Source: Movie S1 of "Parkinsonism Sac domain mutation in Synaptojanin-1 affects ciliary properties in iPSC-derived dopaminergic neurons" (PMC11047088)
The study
Synaptojanin-1 (SJ1) is a phosphoinositide phosphatase enriched in neurons; a mutation in its Sac1 domain (R258Q, "RQ") causes early-onset Parkinsonism. The authors differentiate human iPSCs lacking SJ1 or carrying the RQ mutation, and matching controls, into dopaminergic neurons, and examine their nerve terminals, primary cilia and calcium signalling.

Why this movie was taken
It is the control recording, to be compared with a separate movie of RQ mutant neurons. Live control dopaminergic neurons (isogenic control, apparently the KOLF2.1 line) were loaded with the calcium dye Fluo-4 (shown in white; brighter when calcium rises). No stimulus is described. Imaging was by spinning-disk confocal; single panel, no printed clock. The caption gives 500 ms between frames over 1 minute, but the file has about 200 frames, so the exact total time is unsure. Neuron age is not stated. Scale bar 10 µm.

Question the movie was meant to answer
Does calcium in unstimulated control neurons change over time, and if so, in which cells, how often and in what pattern?

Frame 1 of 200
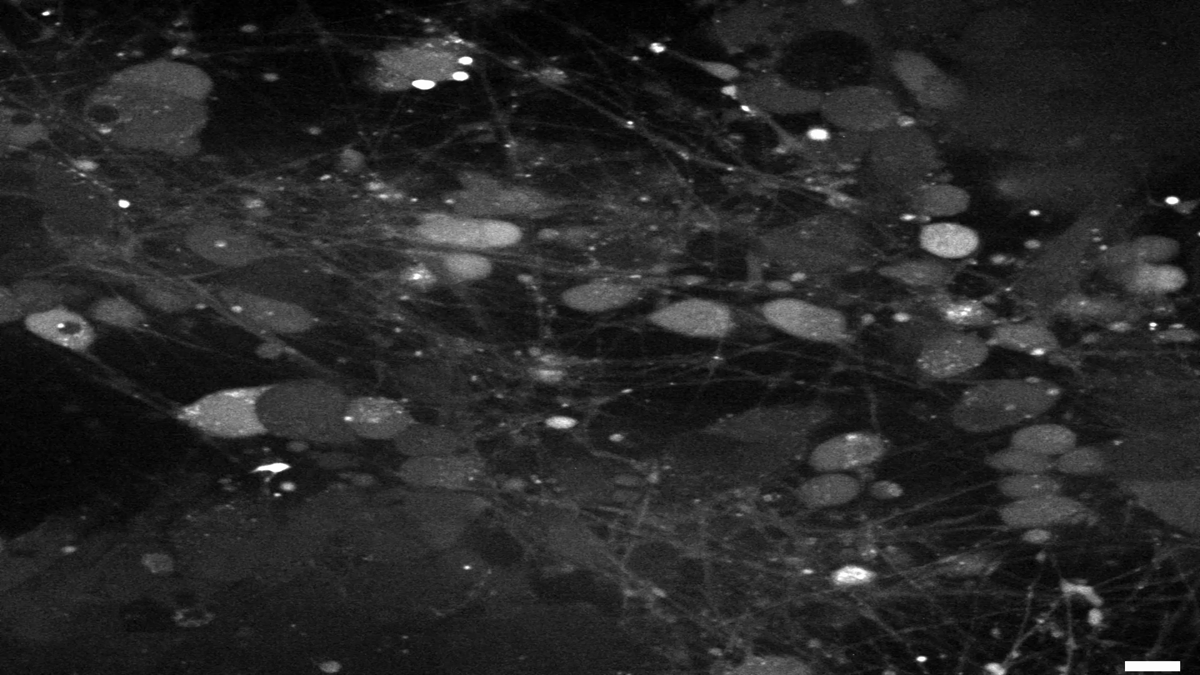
These are human dopaminergic neurons grown into a network, with somata in loose clusters joined by a mesh of thin axons and dendrites. A resting neuron holds cytosolic calcium near 100 nM using plasma-membrane pumps, Na/Ca exchange and uptake into the ER. When it fires, voltage-gated channels let calcium in, and ER release can add to it. Mature midbrain dopaminergic neurons are known to pace themselves, with L-type channels contributing calcium entry, and cultured neurons can also drive one another through synapses. Either could produce activity without a stimulus, so this recording asks whether control cells, with working SJ1, show it, and whether they act singly or together.

At this moment neighbouring somata differ severalfold in Fluo-4 signal: a dim, rounded soma sits directly against a much brighter one, and several isolated somata are moderately bright. Some of the bright cells may be caught during a calcium rise, but Fluo-4 is not ratiometric, so unequal dye loading or a higher resting calcium would look the same. The intense small spots are probably dye trapped in organelles, or dying fragments, rather than signalling. Most neurites are faint, with no obvious network-wide elevation. Only changes within each cell over time can identify activity.

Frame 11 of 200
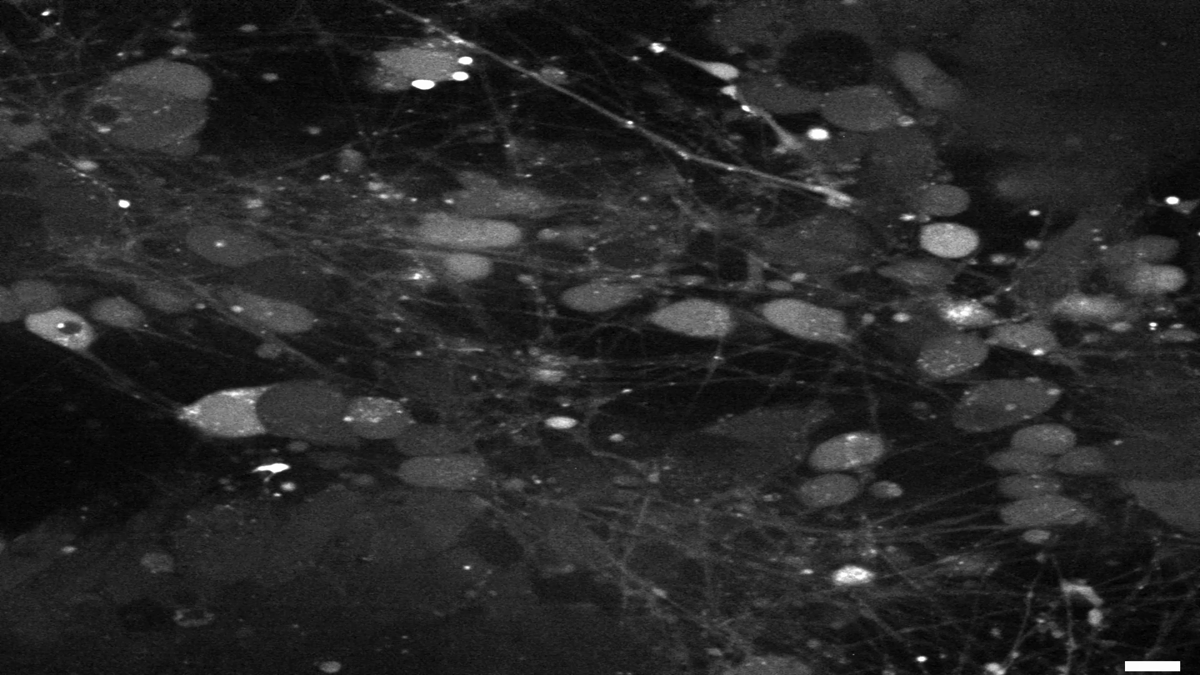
Control neurons do generate calcium transients without a stimulus. The dim soma just below the small central-left cluster fills throughout its cytoplasm by frame 4, rising about 75% from frame 1, and by frame 11 has lost most of this, while the somata around it hardly change. A fast rise and a decay constant near 6 frames (about 2-3 s) fit a burst of spikes opening voltage-gated channels, followed by pumps, exchangers and ER uptake; ER release may contribute.

Near frames 9-11 several cells rise within about two frames of one another: the soma with a bright internal patch right of centre, the strongly speckled soma of the right-hand group, the oval speckled soma beside the dark round cell at upper right (which also pulsed at frame 6), and a long neurite. The neurite lights along its 80 µm or so of visible length within one frame, too fast for diffusion and faster than ordinary ER waves, so an invading action potential is probable. Shared input or chance could explain the timing. The bright elongated soma left of centre instead loses calcium steadily, as if recovering from activity before the recording.

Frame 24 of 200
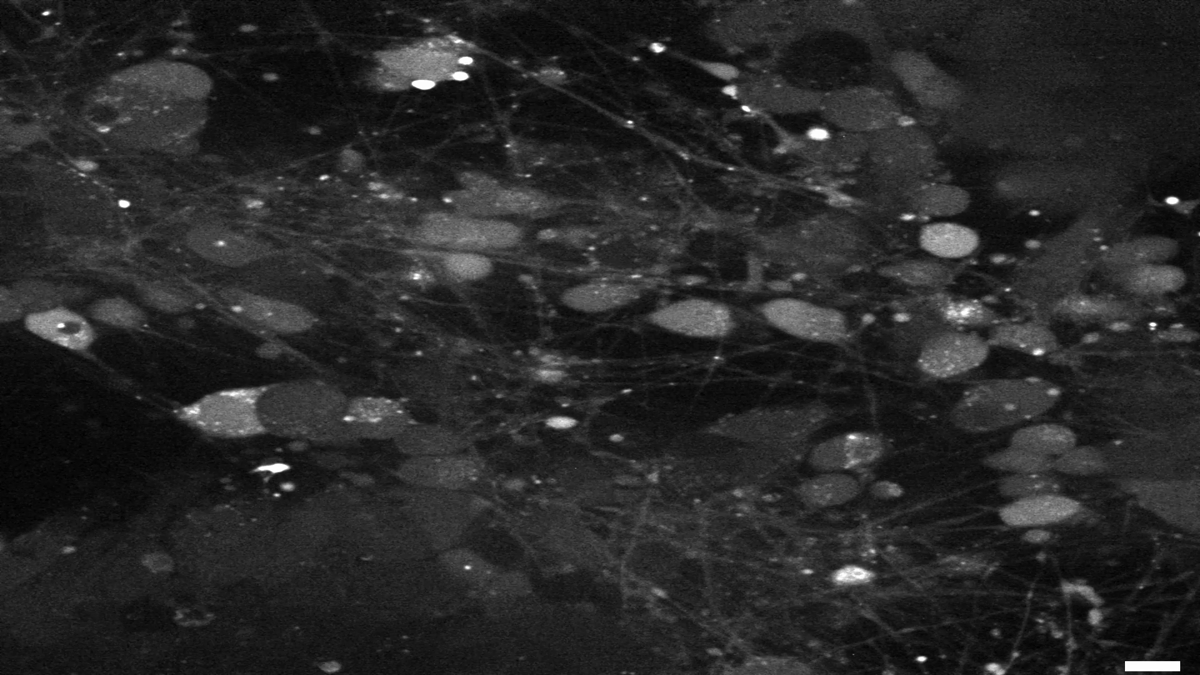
The control neurons clear the earlier group of rises while others fire. The long neurite loses half its gain in about 6 frames, with the short process and spindle-shaped soma near it. The soma with the bright internal patch also loses its diffuse signal, leaving a fixed patch that is probably dye in organelles. Decay much slower than the rise fits pumps, exchangers and organelle uptake after entry stops.

A blurred soma below the right-edge pair peaks at frames 12-13, and a soma at the upper edge near 13. The soma among the bright fragments at the top fires near 16 and again near 21. The oval speckled soma at upper right pulses at 6, 12 and 22, so at least one cell already repeats at short intervals.

By frame 24 the lowest soma of the right-hand stack brightens throughout while the cells pressed against it hardly change, which argues against strong gap-junction coupling there; the round speckled soma higher up rises with it. Two touching blurred cells low in the field start a slower rise together near 21-22, so contact or shared input is possible for them. Activity is distributed over many cells, mostly at different moments.

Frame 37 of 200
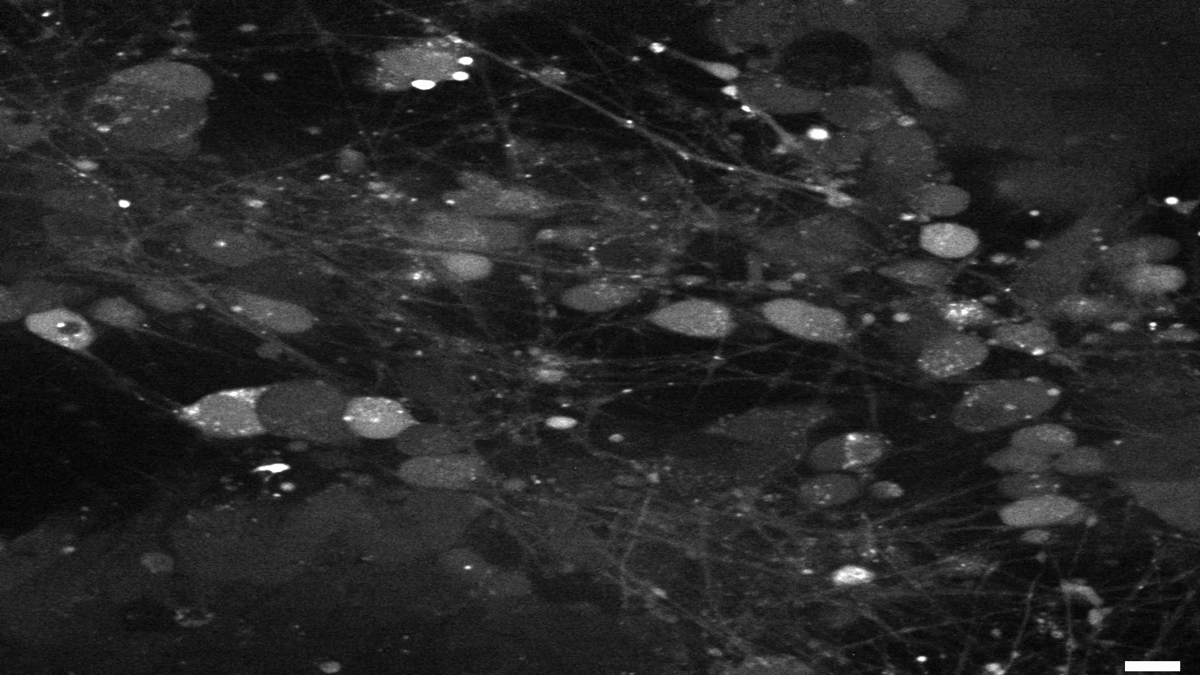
Control neurons keep firing in turn, and several now repeat. The dim soma below the central-left cluster fills again between frames 31 and 33, some 29 frames (9-15 s) after its first transient. It is already fading when the speckled soma at the cluster's end rises from about frame 34 to a peak at 37, its diffuse signal growing around fixed speckles that suggest trapped dye. A lag of 2-3 frames is long for a direct synapse, so independent pacing is as likely. The large round soma touching the speckled cell stays dim, again against strong gap-junction spread.

The soma at the upper edge fires again near 35, about 23 frames after its first event. At frame 37 the long neurite lights again, 27 frames after its first rise, with the short process and spindle-shaped soma. These share the same onset and form one continuous line meeting at a swelling, so they most likely belong to one branched neuron.

The bright elongated soma left of centre drops to a stable low level by about frame 35, so its early brightness was a prolonged elevation. The lowest right-hand soma rises a second time near frame 31, so renewed entry, not only slow clearance, keeps it raised.

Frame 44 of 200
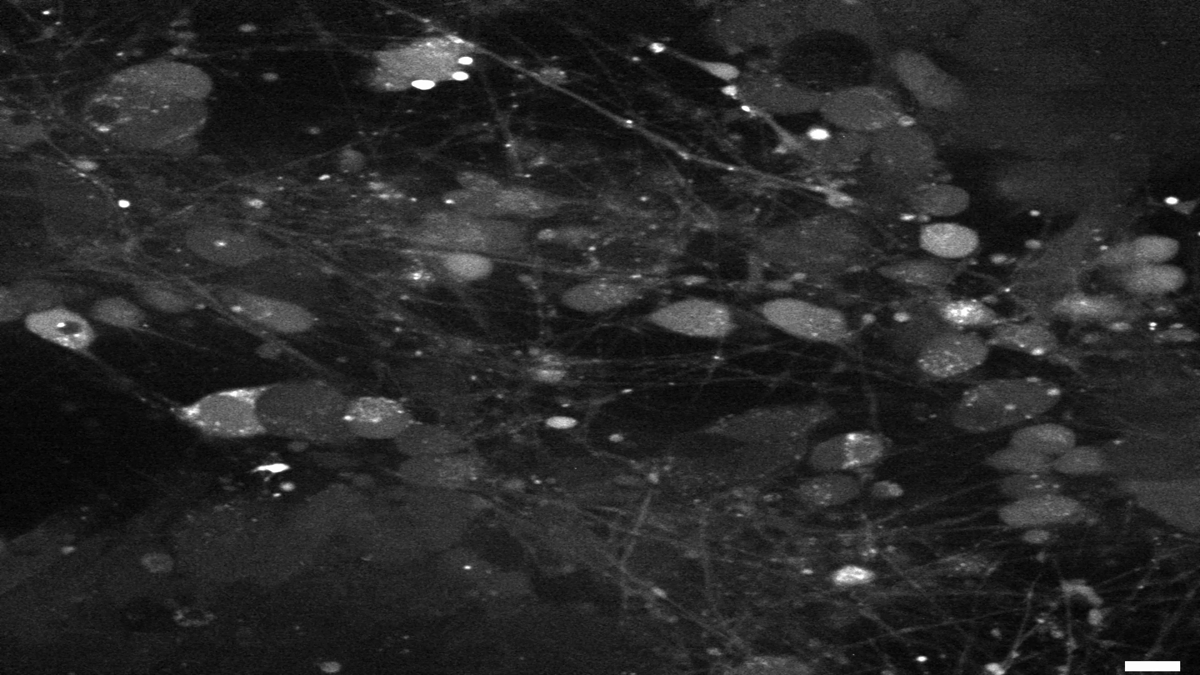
Several control neurons now raise calcium almost together. The upper soma of the right-edge pair nearly doubles between frames 42 and 44, while the blurred soma below the pair and the strongly speckled soma rise within about a frame of it. The oval speckled soma at upper right brightens by 43, the soma beside the bright fragments at the top by about 44, and a thick neurite at the lower-right edge from about 42. The blurred, strongly speckled and oval upper-right somata also rose within two frames of one another near 10-12, so part of this group recurs. That favours shared synaptic drive, although independent pacemakers could still coincide twice, and many somata stay steady, so this is not a network-wide burst.

Meanwhile, the dim soma below the central-left cluster returns close to baseline, and the speckled soma at the cluster's end clears most of its rise. The lowest right-hand soma also nearly reaches baseline, so its elevation was a prolonged transient. The long neurite and its attached spindle-shaped soma lose almost half of their gain in about 6 frames, matching their first decay and suggesting the same clearance each time.

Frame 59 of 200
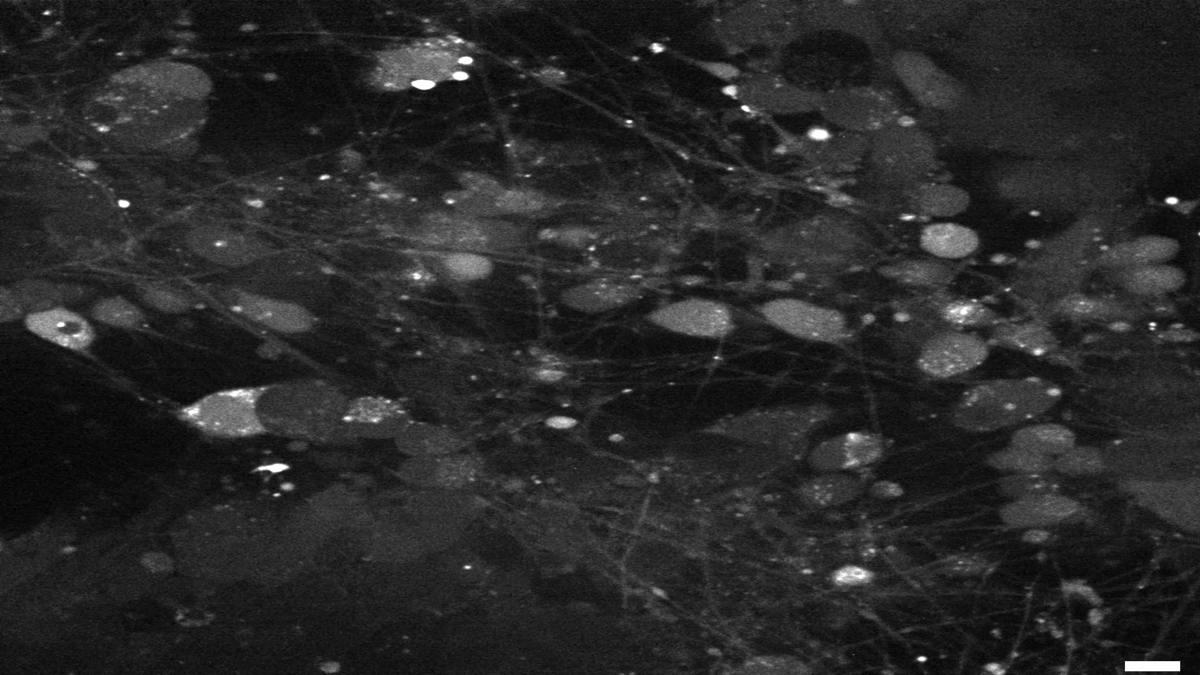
The control neurons extend the grouped rise for a moment and then recover at different rates. The soma with the bright internal patch, right of centre, fires at 45-46, as it did near frame 10 just ahead of the blurred soma, which makes shared input to this right-hand set more plausible. A small soma in the right-hand stack rises at 44-45 too.

The blurred soma below the right-edge pair loses half its gain in about 5 frames. The pair's upper soma fires again at 48-49 and then declines in steps with small renewed rises, still raised at frame 59; repeated spiking, rather than slow extrusion alone, therefore prolongs its elevation. The long neurite, its process and spindle-shaped soma approach a faint baseline together.

Other cells keep their own schedules. The oval speckled soma at upper right pulses near 49 and 54, and the upper-edge soma fires at 53, the third event in a series spaced about 18-23 frames, which resembles slow pacing. The round speckled soma of the right-hand group fires at 56-57 while its neighbours stay flat, and the brightest soma of the central-left cluster rises near 58. Activity is ongoing in many cells, partly grouped and mostly cell by cell.

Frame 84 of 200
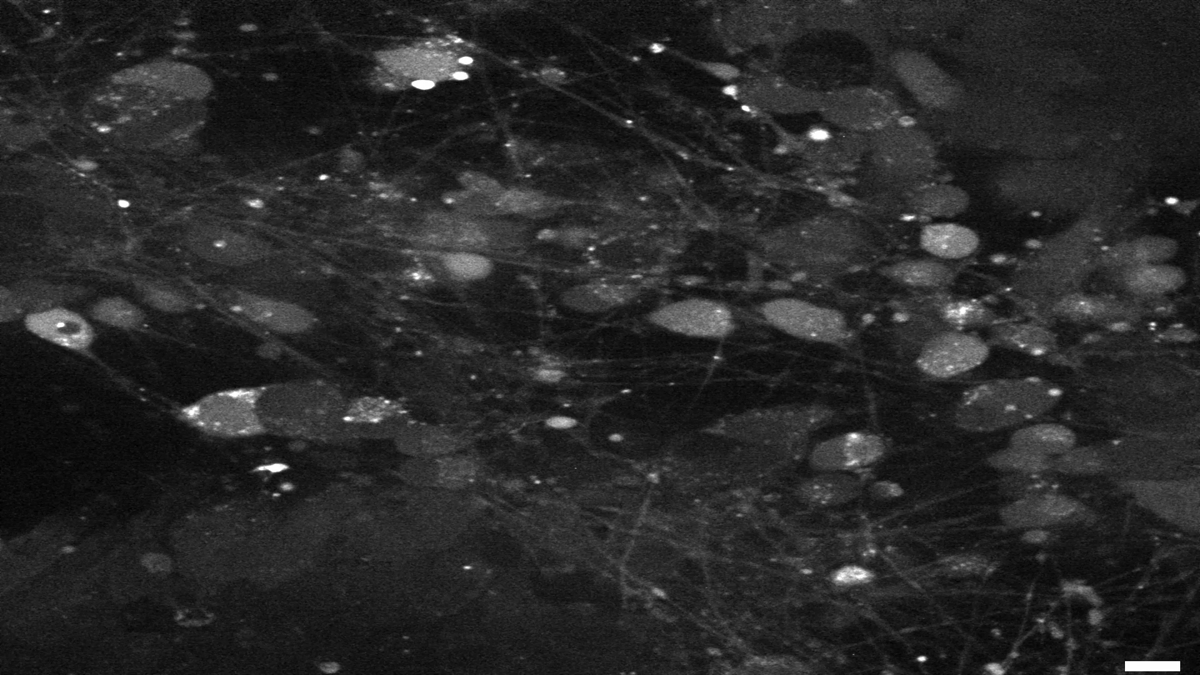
The control neurons stay active, and part of the group that rose near frame 44 rises together again. The dim soma below the central-left cluster fires a third time at 62-65. Its onsets, near 3, 32 and 62, are about 29-30 frames (9-15 s) apart, an almost regular interval that fits slow pacing or bursting. The speckled soma at the cluster's end does not follow this time, which weakens the idea of a reliable synaptic link. The soma with the bright internal patch and the round speckled soma fire near 63-64.

Between about 76 and 80 a looser group rises: the upper-edge soma, the oval speckled soma at upper right, the patch-bearing soma, the round speckled soma, the blurred soma and the upper soma of the right-edge pair. Several of these fired together near 42-46, and the patch-bearing, blurred and oval somata also near 10-12. A recurring subset favours shared drive, though membership changes each time.

The pair's lower soma does not take part; it falls to its lowest level by about 80 and rises only at 84, so touching partners fire separately. The long neurite shows no third event here.

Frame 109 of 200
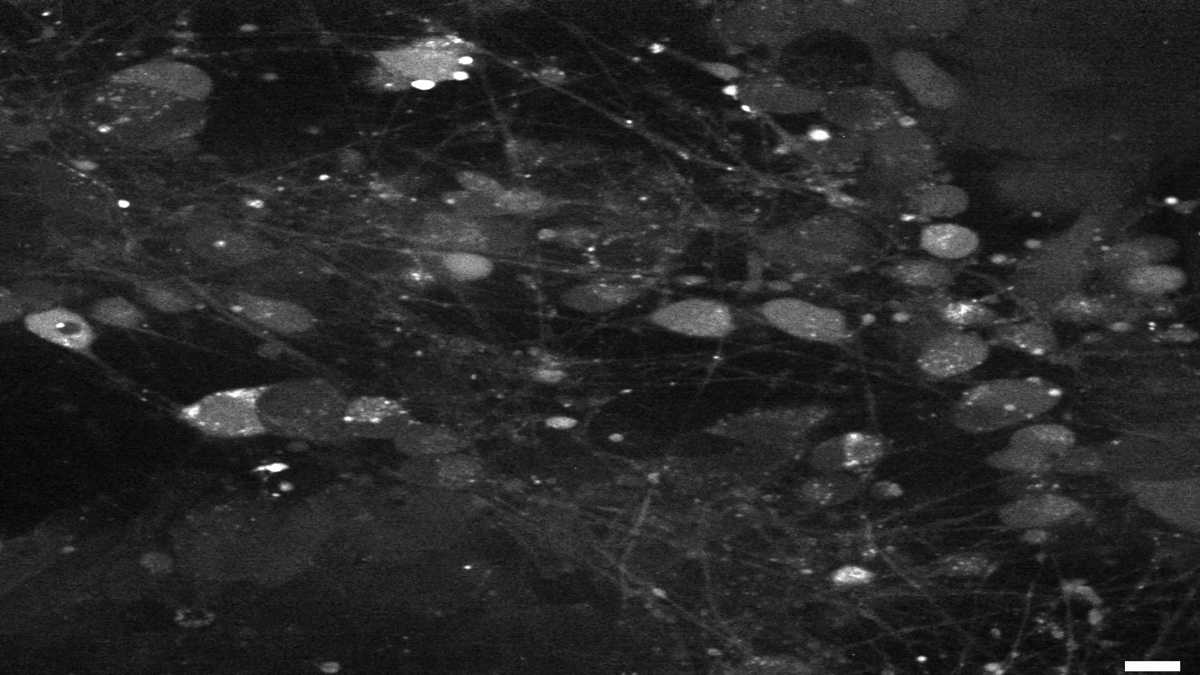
Individual control neurons fire in quick succession near frames 84-90. The soma just below the brightest one of the upper-right cluster brightens by nearly half at 85-86 while that neighbour hardly changes, and the lower soma of the right-edge pair climbs from 84 to 87 without its upper partner. The lowest right-hand soma fills at 86-90, 63 frames (19-32 s) after its first event, and is near baseline by 109, with a decay constant near 9 frames against 5-6 in the dim soma below the central-left cluster; weaker extrusion, stronger buffering or further spiking could explain the difference.

That dim soma fires at about 87 and again at 96, the latter followed within 2-3 frames by the speckled soma at the cluster's end. This repeats the order seen near 32-35, so a one-way influence is possible but inconstant. Its earlier regular interval breaks down.

The long neurite, process and spindle-shaped soma have a third shared transient from frame 88; intervals of about 27 and 51 frames fit irregular bursts or synaptic drive better than strict pacing. The large oval soma of the right-hand group rises only slowly and modestly from about 97 and stays raised, a different kind of calcium change.

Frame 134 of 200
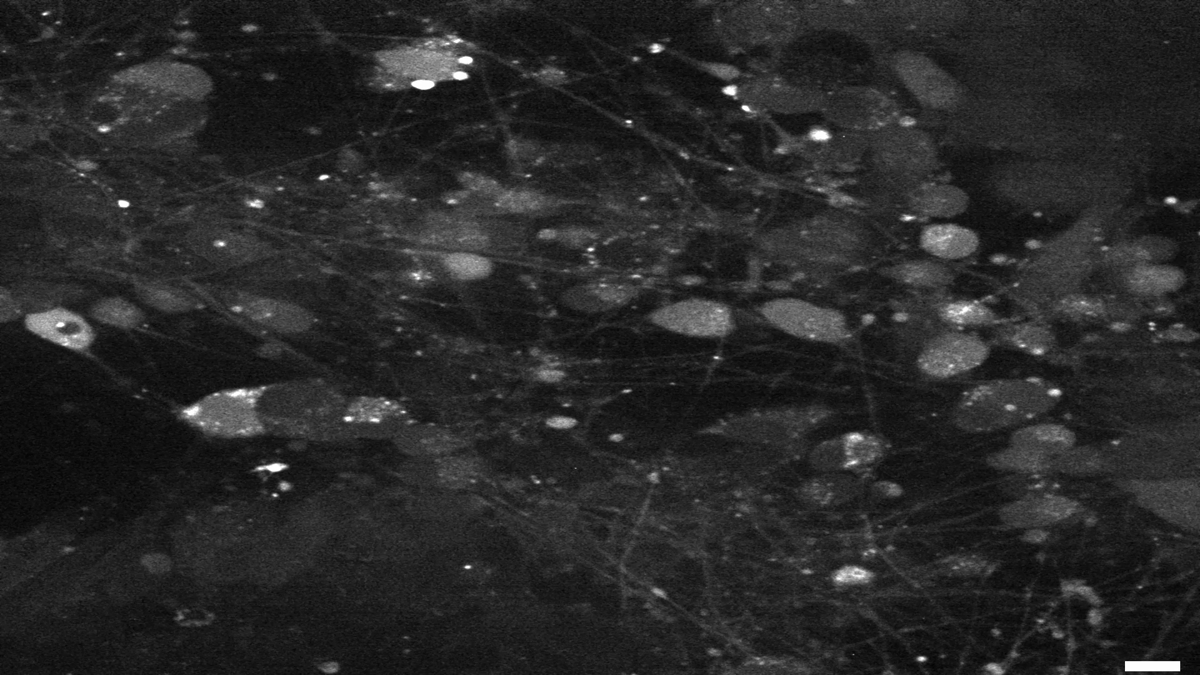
The control neurons go on firing, though several repeats are now smaller. In the right-hand group the lowest soma rises about 30% at 118-119, its third event, and the round speckled soma rises within about two frames, to a peak at 121. These same two cells also rose together near frame 24, so occasional shared input is possible, although each has fired without the other. The round soma falls only partly by 134, suggesting slow clearance or continued spiking. The large oval soma below it leaves its raised plateau over the same period, so the neighbours do not fill together.

The dim soma below the central-left cluster makes two small transients near 114 and 124, and the speckled soma at the cluster's end fires near 111 and 126. Only the second of these follows the dim cell, so their link remains loose. The oval soma left of centre shows a small rise at 120-121, the upper-edge soma fires at 124 and 133, and the strongly speckled soma at 132.

Smaller transients may mean fewer spikes, but dye loss and rising background would also shrink them. The long neurite has no new event.

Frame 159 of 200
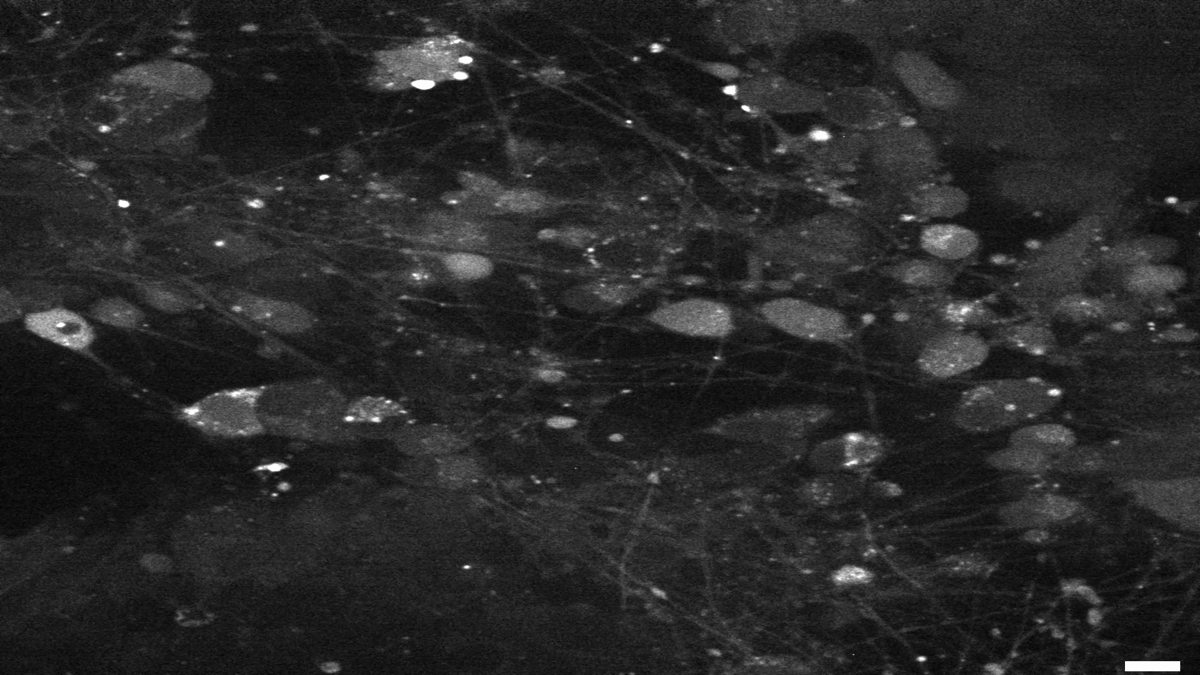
Control neurons that had been silent for many frames fire again. The irregular soma above the elongated cell left of centre fills from about frame 142, peaks near 145 and falls to near baseline by about 156, while a process extending from it brightens too. The elongated cell and the bright oval soma below it stay steady, so a focus change is unlikely and the calcium is confined to one neuron. The rise takes 3-4 frames and the decay constant is near 7, much like the other transients, so spiking with calcium entry is probable.

The upper soma of the right-edge pair, flat since about frame 90, fires at 142 and again at 148. The blurred soma below the pair rises at 148-149 with the second event. Since these two also rose within a frame of each other near 44 and 79, shared input or a connection is a reasonable guess. The upper-edge soma fires at 151, and the dim soma below the central-left cluster shows a small transient near 153.

The round speckled soma of the right-hand group recovers close to its earlier baseline, so its rise was a prolonged transient. The long neurite stays quiet.

